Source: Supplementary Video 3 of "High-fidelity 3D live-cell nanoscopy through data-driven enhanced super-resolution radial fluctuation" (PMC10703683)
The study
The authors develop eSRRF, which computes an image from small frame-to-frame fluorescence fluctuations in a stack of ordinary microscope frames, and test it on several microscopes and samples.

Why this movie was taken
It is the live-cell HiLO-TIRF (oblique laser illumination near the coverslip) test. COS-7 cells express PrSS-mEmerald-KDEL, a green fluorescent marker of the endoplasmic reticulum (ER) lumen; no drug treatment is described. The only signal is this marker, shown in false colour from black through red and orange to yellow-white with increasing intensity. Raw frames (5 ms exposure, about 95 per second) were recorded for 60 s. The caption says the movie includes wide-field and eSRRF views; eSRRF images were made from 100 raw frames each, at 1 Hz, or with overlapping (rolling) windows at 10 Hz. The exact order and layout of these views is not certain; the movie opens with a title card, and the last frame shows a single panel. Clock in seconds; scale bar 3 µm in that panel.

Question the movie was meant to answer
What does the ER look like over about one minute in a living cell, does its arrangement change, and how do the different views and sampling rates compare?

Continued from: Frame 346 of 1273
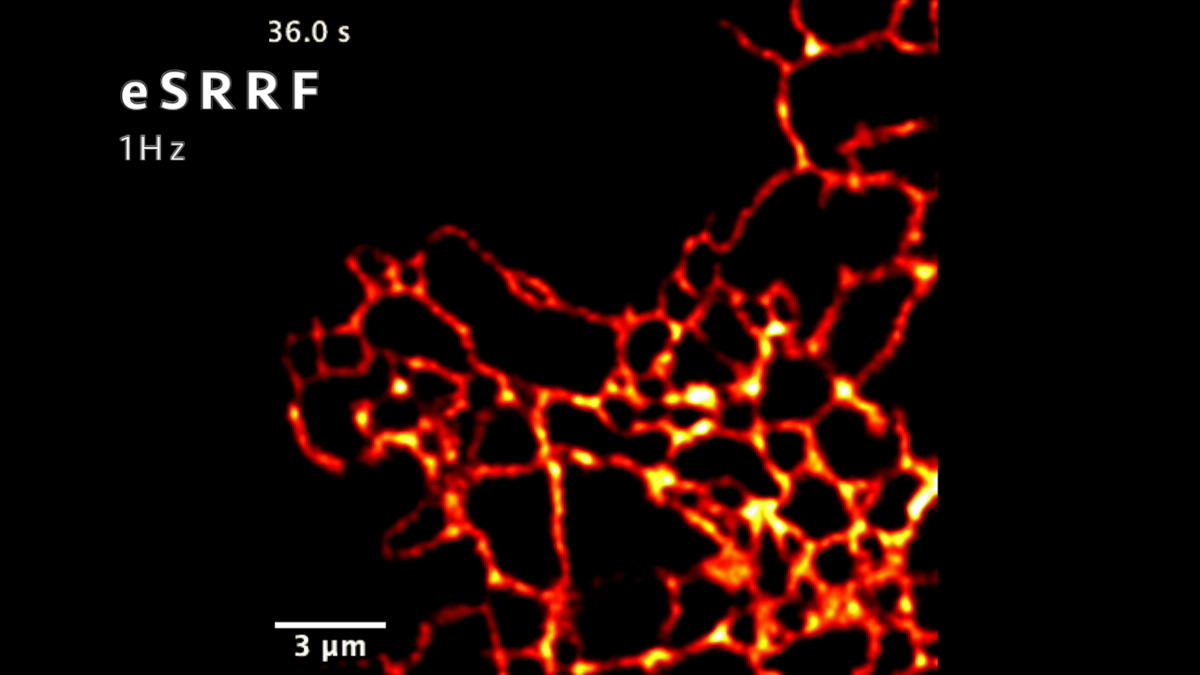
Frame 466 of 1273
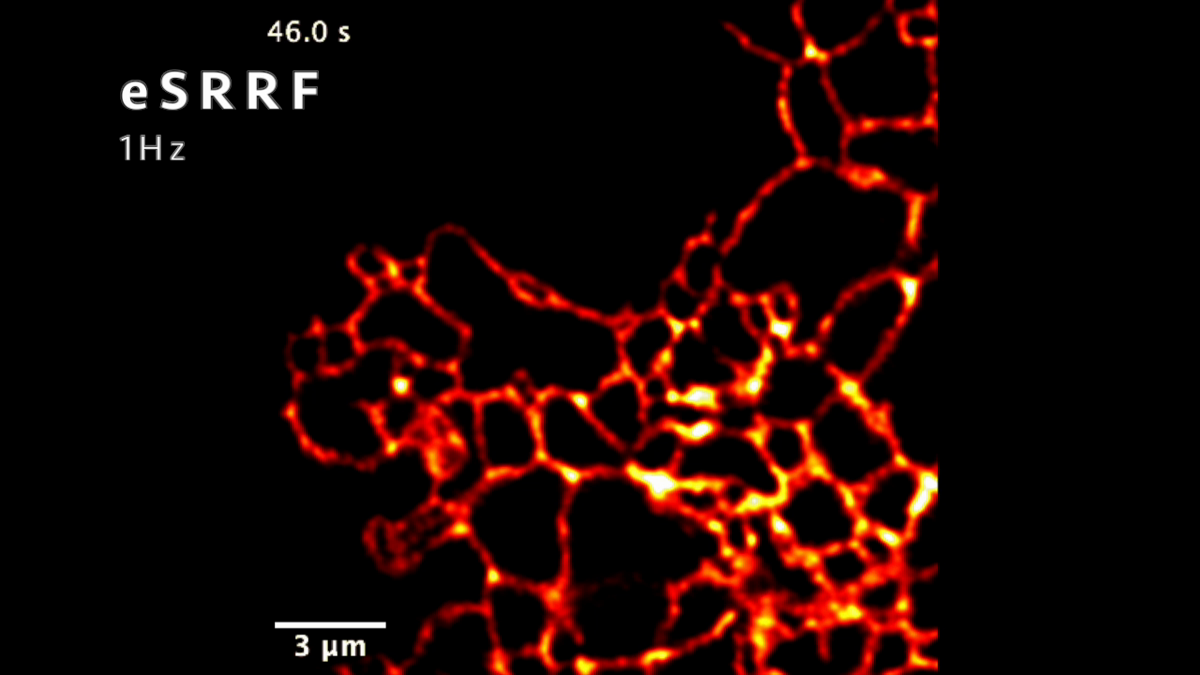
The ER closes several new loops over these 10 s by extending tubules across open polygons. Beside the two brightest patches, a small hanging loop stretches downward from about 41.0 s, nearly reaches the opposite tubule at 44.0 s and meets it by 46.0 s, dividing the polygon. Bright lumen at the contact fits a new junction, probably atlastin-mediated, though fusion itself is not resolved. In the uppermost polygon, a stub just under 1 µm long hangs from the bright junction at 43.0 s, a faint trace runs on beyond it at 44.0 s, and by 45.0 s a tubule about 2 µm long joins the corner of the tubule opposite. Outgrowth followed by joining explains this order best.

Slower sliding separates two vertical tubules that almost met at one point: their junctions drift nearly 1 µm apart, probably pulled by unequal tension. The outer loop that ended freely at 36.0 s is closed again, so its opening was reversible.

The hairpin's end widens into hazy, parallel strands. This may be new tubules, but one tubule swinging within the 100-frame window could look the same.

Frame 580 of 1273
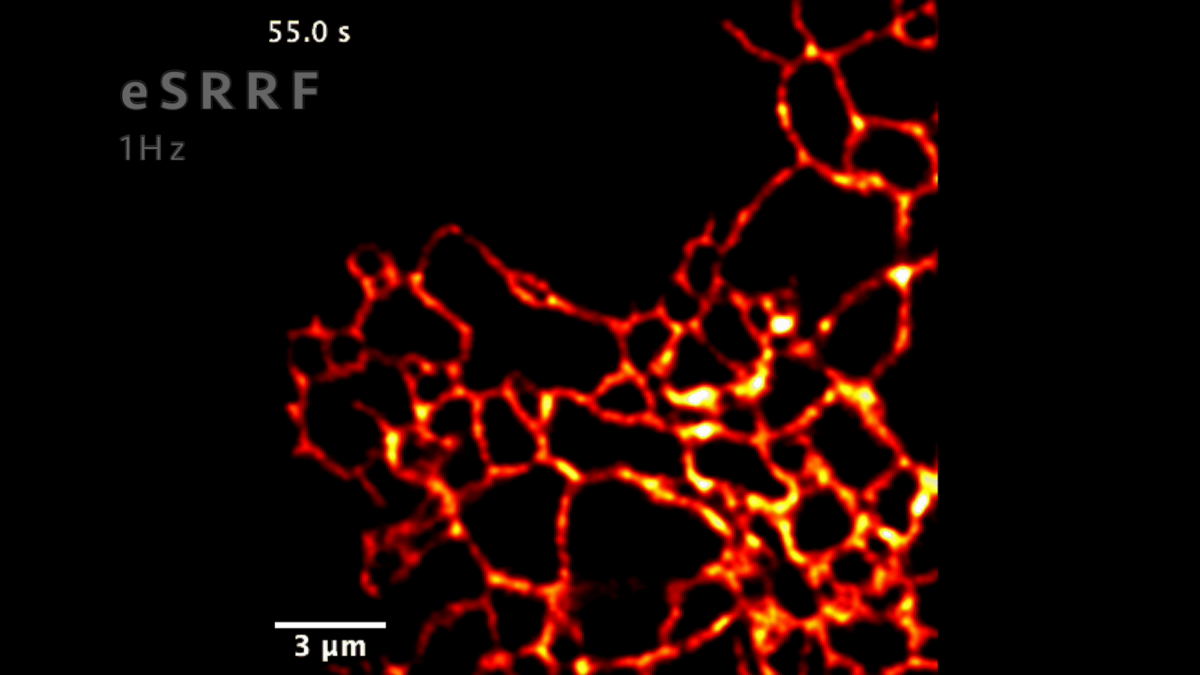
The ER reroutes a connection in its centre by moving one end of a tubule. The diagonal tubule beside the bright patches still meets the bright lower junction at 49.0 s. Its end looks hazy at 50.0 s, and by 51.0 s it joins the lower bright patch instead, over 1 µm away, so two neighbouring polygons become one long one. Junction sliding along an intervening tubule, or release followed by rapid refusion, could do this; at 1 Hz I cannot tell which. Meanwhile lumen at the old junction spreads into a thinner, longer tubule, as if a small reservoir of membrane were drawn out.

Just outward, a single upright tubule at 47.0 s becomes a Y with two arms around a narrow triangle by 50.0 s, as if its upper junction had split and slid. One arm then hangs free at 52.0 s and is joined again by 55.0 s. The compact tangle near the outer loop opens into small loops by 49.0 s, so it was probably crowded tubules. The outer loop ends at 55.0 s with free tips, so its closure was again temporary. The hairpin stays about 3 µm long while its parallel strands become irregular, which fits continued swinging rather than retraction.

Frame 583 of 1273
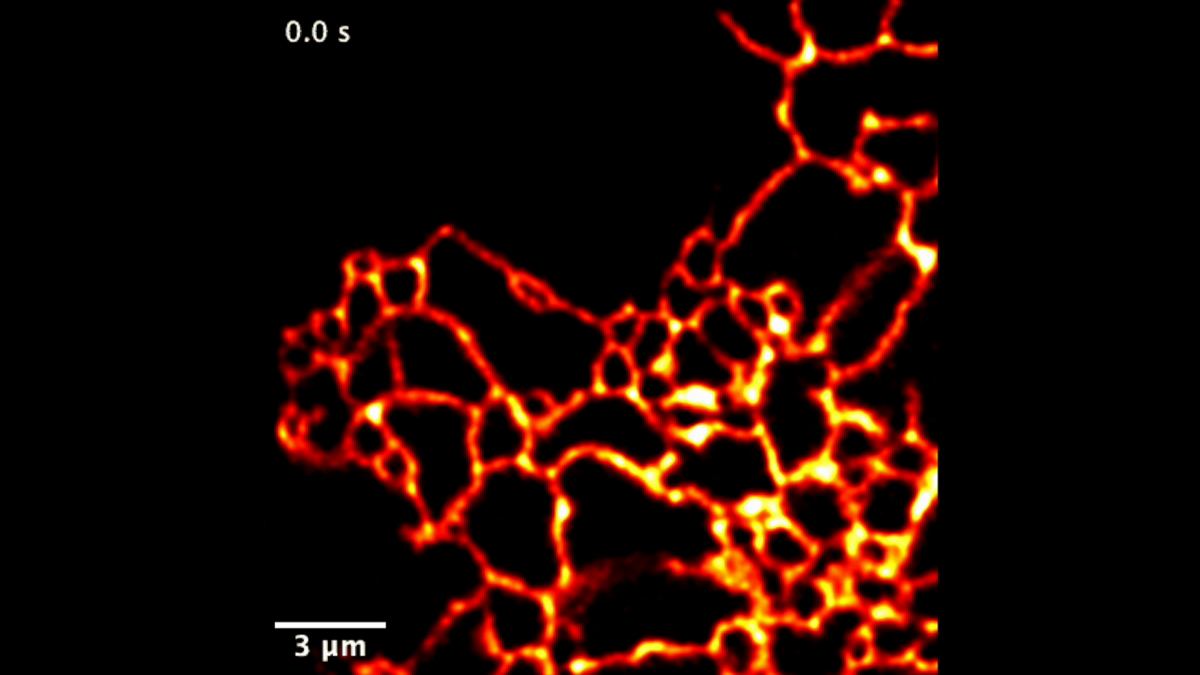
The ER has not jumped to a new arrangement: the clock has returned to 0.0 s, so the movie is replaying the same minute, probably as the 10 Hz rolling version. Reading the differences in true time order, from this state to 55.0 s, gives the net remodelling.

The ER replaces many connections but keeps some landmarks. The two brightest lumenal patches, several long tubules and even a small eyelet on the outer tubule occupy nearly the same places at both times. By contrast, crosslinks dividing the sparse peripheral lobe at 0.0 s are gone by 55.0 s, while a tubule has divided the open uppermost polygon. The persistent sites may be attached to other structures or under balanced tension, but no anchor is labelled. The whole network is also brighter at 0.0 s, probably because mEmerald has not yet bleached, so the dimmest crosslinks could be under-counted late on.

Much of the dense starting region already resolves into small loops, although wide-field showed patches at this same clock time. That supports packed tubules there, though the brightest patches remain solid. Two polygon edges stay hazy at 0.0 s despite the sharper view, consistent with tubules moving within the 100-frame window or weak focus.

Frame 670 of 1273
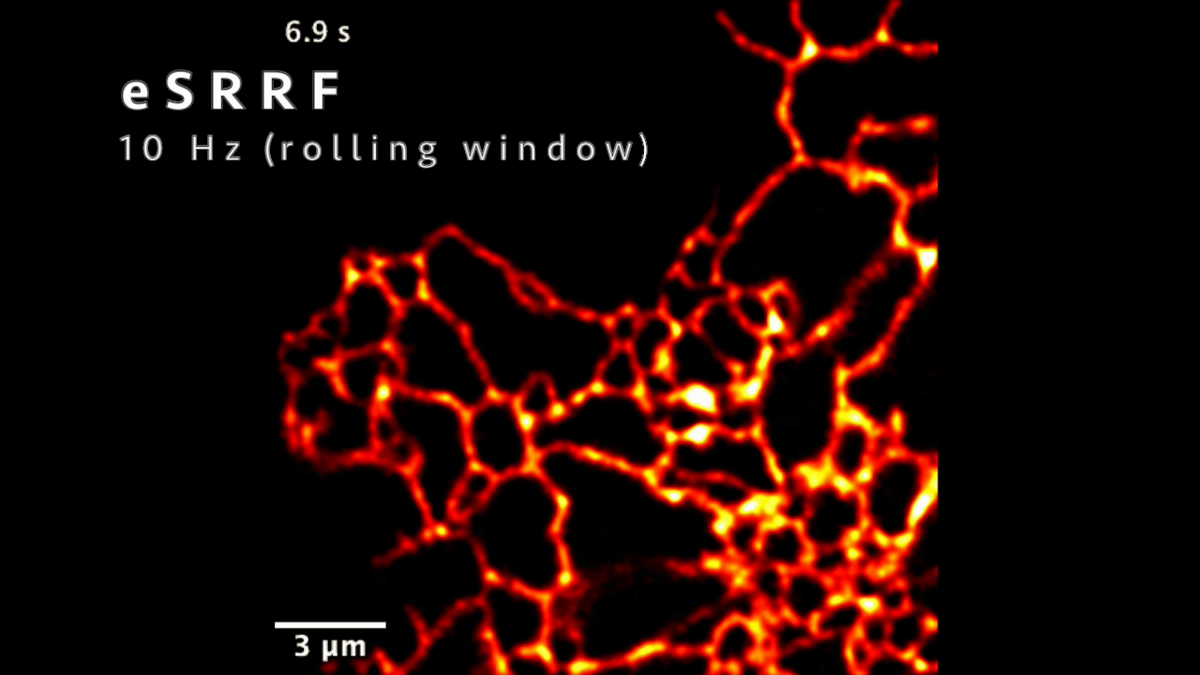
The ER sends new tubules across two polygons beside the dense region. Below the two bright patches, a short strand projects from the dense side from about 3 s, spans most of the gap by 4.5 s and, after a brief partial withdrawal near 5.8 s, divides the polygon by 6.9 s. Its free-ended start favours a tubule pulled outward and then joined, over one peeling from a patch. In the larger polygon below, a straight tubule over 2 µm long starts near the dense side at about 5.0 s and spans the gap by 6.0 s. Known growth speeds near 1 µm/s [PMC11494354] make such second-scale crossings plausible.

In the polygon toward the sparse periphery, the weak edge blurs at 2.4 s and a spur points inward at 2.9–3.6 s and again near 5.8 s, while a dim edge still reaches the V-shaped corner. A side branch, or one edge swinging within the averaging window, could look like this; a single sharp edge returns by 6.9 s. Between, a second strand appears along the neighbouring limb and closes a narrow loop by about 5.5 s, so the moving membrane may have joined there. The blunt tip nearby lengthens mainly after 4.5 s.

Overlapping windows still average about a second, so 10 Hz smooths the sequence but does not freeze faster motion.

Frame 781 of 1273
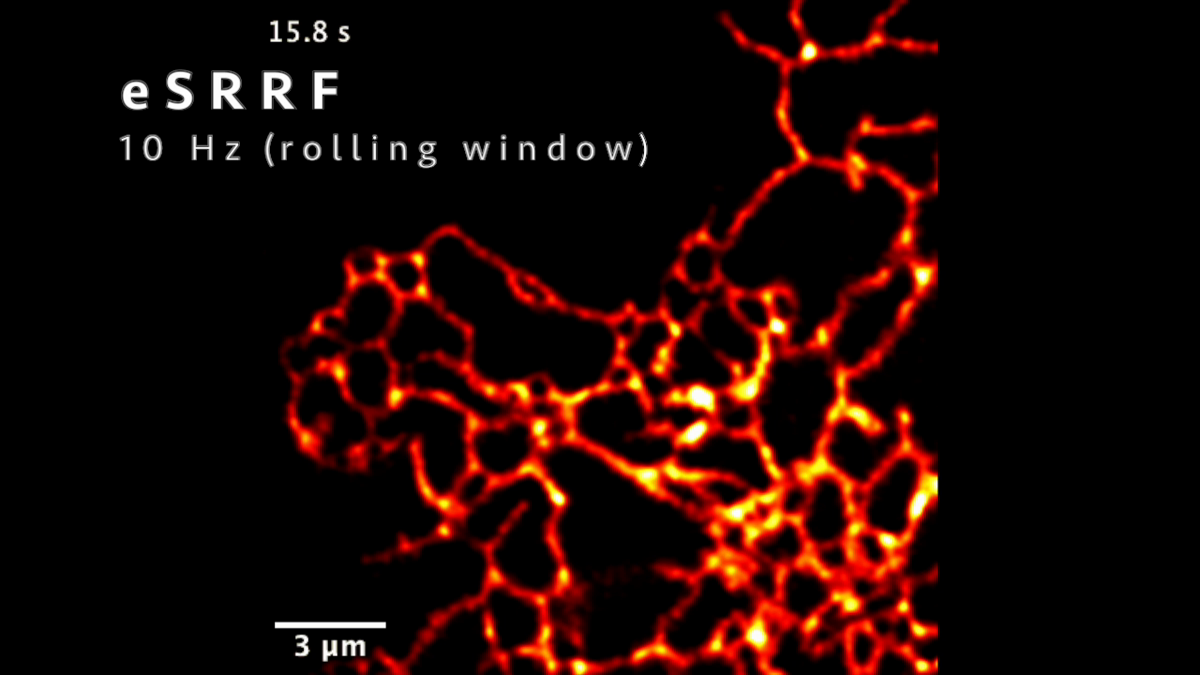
The ER shifts a central junction cluster by about 1 µm in a short burst. The polygon left of the two bright patches keeps its far corner until about 12.9 s. That corner then blurs into an X-shaped crossing at 14.4 s, and by 15.8 s it has re-formed nearer the patches, with small loops behind it. Sliding junctions pulled by unequal tension fit this, though rapid release and refusion remain possible. Upstream, the arching tubule seen in wide-field starts as a free stub at about 7.9 s, reaches the far side by 11.5–12 s and still holds, with its neighbour now bent onto it; this order supports outgrowth and then joining.

Below the small oval loop, the weak polygon edge has released: it blurs from 14.4 s and at 15.8 s it is a free-ended spur pointing inward. Here the link to the corner is lost, unlike the earlier hook, when a dim edge remained.

The hazy band beside the largest upper polygon sharpens into a kinked tubule by 14.4–15.8 s, so a wobbling tubule probably settled or came into focus. The bridge below the bright patches persists, and those patches stay put.

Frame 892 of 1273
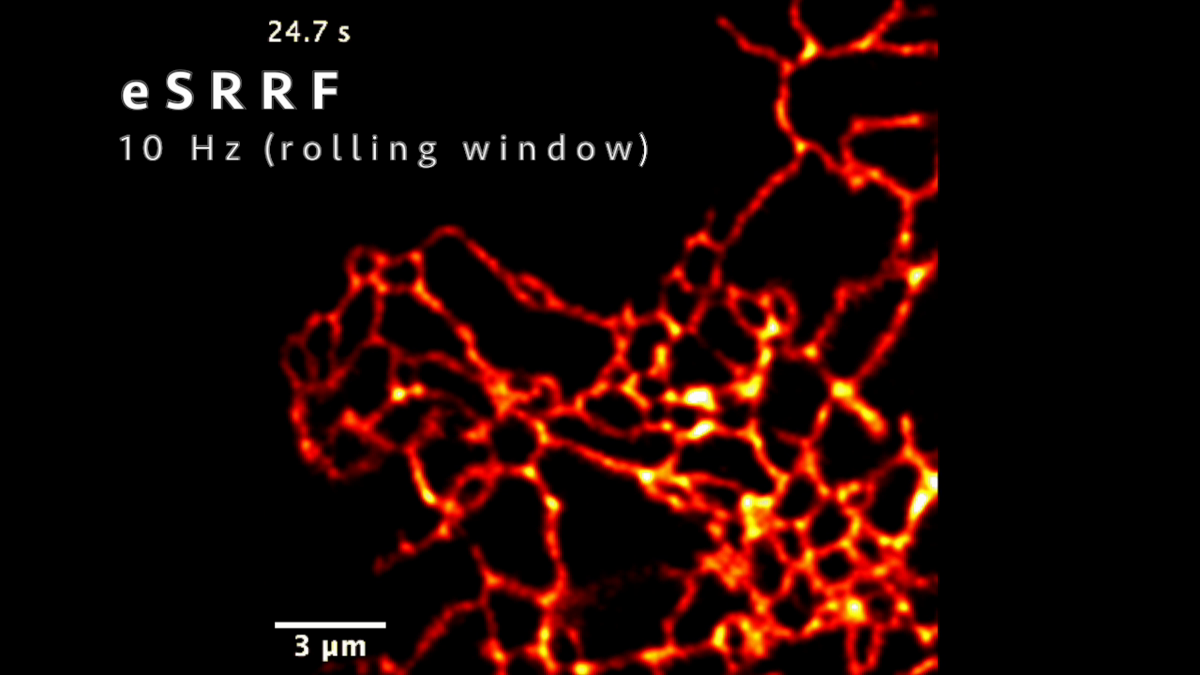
The ER partly reverses the junction shift of the last note, then divides the reopened polygon with a new tubule. The short connection at the corner nearest the bright patches is lost by 17.2 s, so the polygon stretches outward again. From the lower bright patch, a stub already present at 15.8 s sends a faint strand across the gap over the next few seconds. It appears to reach the far junction by about 20.4 s, and a clearer tubule holds at 24.7 s. Outgrowth followed by atlastin-mediated fusion is likely, with lumen filling a tubule first seen as dim, although sideways motion within the averaging window could also make it faint.

Below the small oval loop, the free spur retracts to a stub between 17.2 and 20.4 s without rejoining, consistent with tension reeling in detached membrane. In the sparse lobe, loops change shape and the arching tubule becomes hazy by 23.2 s, probably because it is moving. The bright patches still stay put.

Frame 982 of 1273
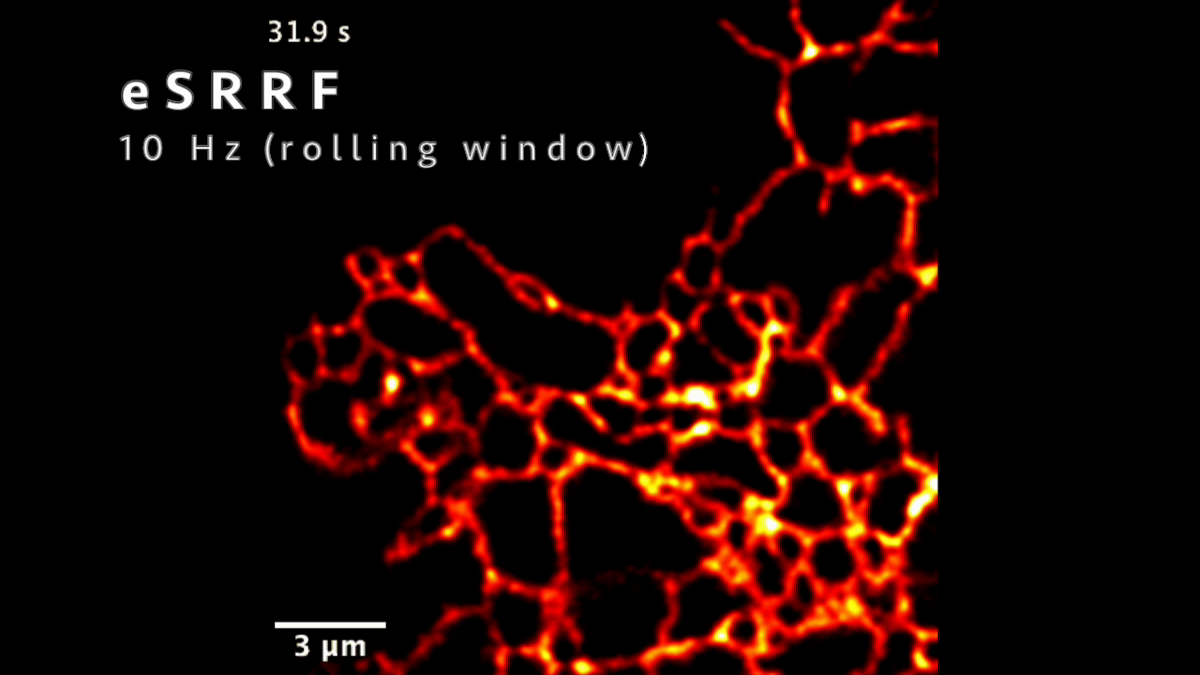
The ER throws out and withdraws a long tubule within three seconds. In the largest upper polygon, a spike leaves the lower tubule at about 26 s and grows roughly 2 µm in about a second. It pauses with its tip just short of the opposite side from 27.1 to 27.6 s, then shrinks about as fast and is a stub by 28.8 s. A dim gap of about 0.3 µm remains at its closest approach, so brief tethering cannot be excluded, but fusion is unlikely. Loss of a motor or microtubule-tip attachment, then recoil under membrane tension, fits.

The ER also reseals the polygon below the small oval loop. The stub from the lower junction is free at 25.4 s, two thin parallel strands cross the gap by 27.1 s, and a single solid edge holds from about 29 s, so the release was temporary. The narrow loop on the limb opens over the same seconds, its outer strand probably peeling off to form part of that edge; its remnant, an inward spur, has collapsed by 31.9 s. The oval loop itself persists.

In the sparse lobe, two bright spots condense into one as crosslinks are lost and lumen collects in a hazy tangle, probably from collapsing or moving tubules. A small triangle has also formed at the central junction by 30.7 s.

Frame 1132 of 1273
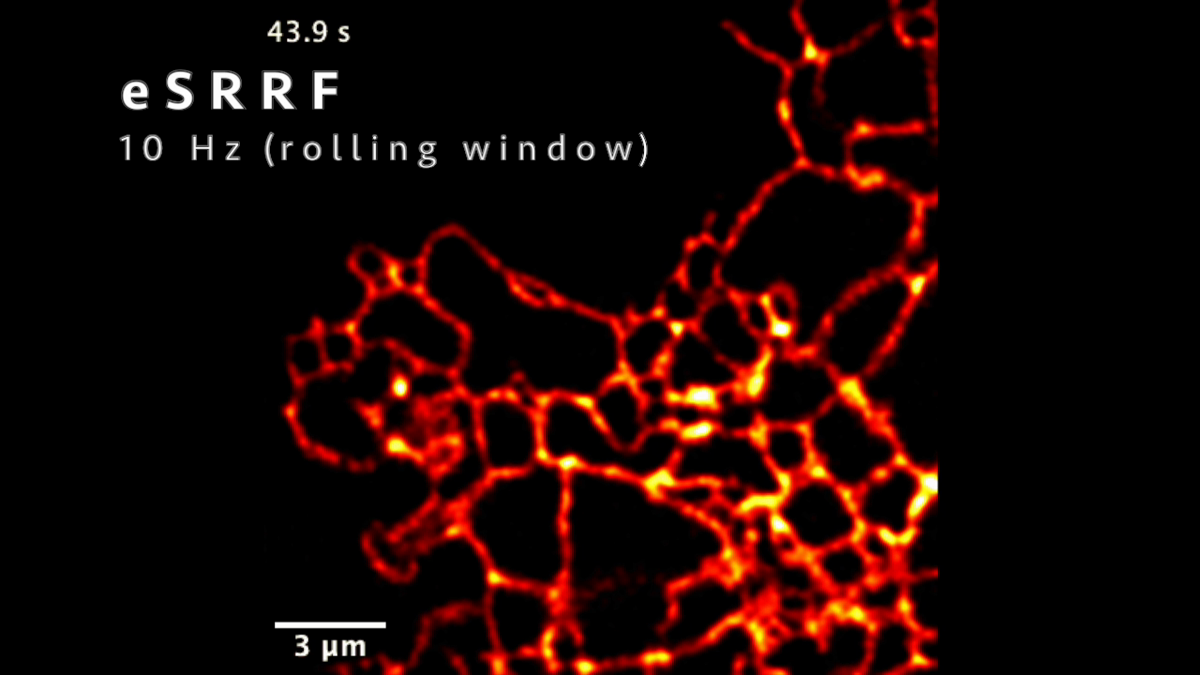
The ER closes a small ring early, then sends new tubules into open space. The central junction triangle shrinks from 33.8 s and is a single junction by about 36 s, a continuous collapse that fits junction sliding under membrane tension. Beside the bright patches, a loop's tip parts by a few tenths of a micrometre near 34–35 s, touches again by about 36 s, then hangs progressively lower but stops short of the opposite tubule at 43.9 s. In the uppermost polygon, a bump on the bright junction at 42.5 s becomes a strand about 1 µm long by 43.5 s, whose dim leading part bends toward the opposite corner at 43.9 s. It has not yet joined, so this is outgrowth from one side.

The blunt process opens into a hairpin by 33.8 s, then fills with hazy strands from 37.9 s while its tip bends into a hook, probably several tubules moving together. The sparse-lobe tangle smears into a sheet-like patch near 39.8 s but shows small loops again by 43.9 s, favouring packed, restless tubules over a stable sheet.

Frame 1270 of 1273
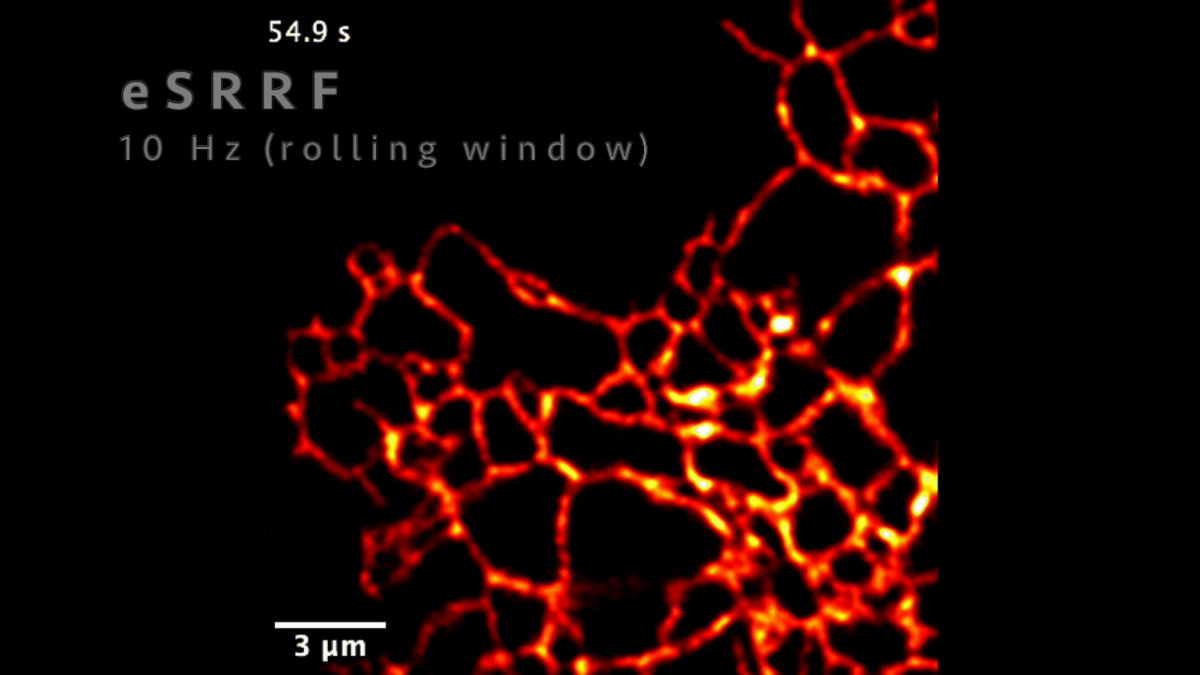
The ER completes two of the connections it was building, then reroutes one. The loop beside the bright patches meets the opposite junction by about 45.8 s, where lumen swells briefly. Its diagonal tubule stays attached until about 49.7 s, blurs at 50.2 s, and by 50.6 s ends at the lower bright patch. A short tubule already links patch and junction, so sliding along it now seems likelier than release and refusion. Lumen then spreads from the swollen junction along the neighbouring tubule, lengthening the polygon.

In the uppermost polygon, the dim strand spans the gap by about 44.6 s, within a second of reaching halfway, and persists, supporting outgrowth followed by fusion. Just outward from the rerouted tubule, an upright tubule becomes a Y with two arms by 50.4 s; one arm lets go at its lower end from about 51.1 s and is joined again by 54.0 s, so the narrow triangle opens and re-closes.

The sparse-lobe tangle narrows, then opens into small loops, again favouring packed tubules. Over the minute, the ER has kept its bright patches and long tubules while continually exchanging crosslinks.

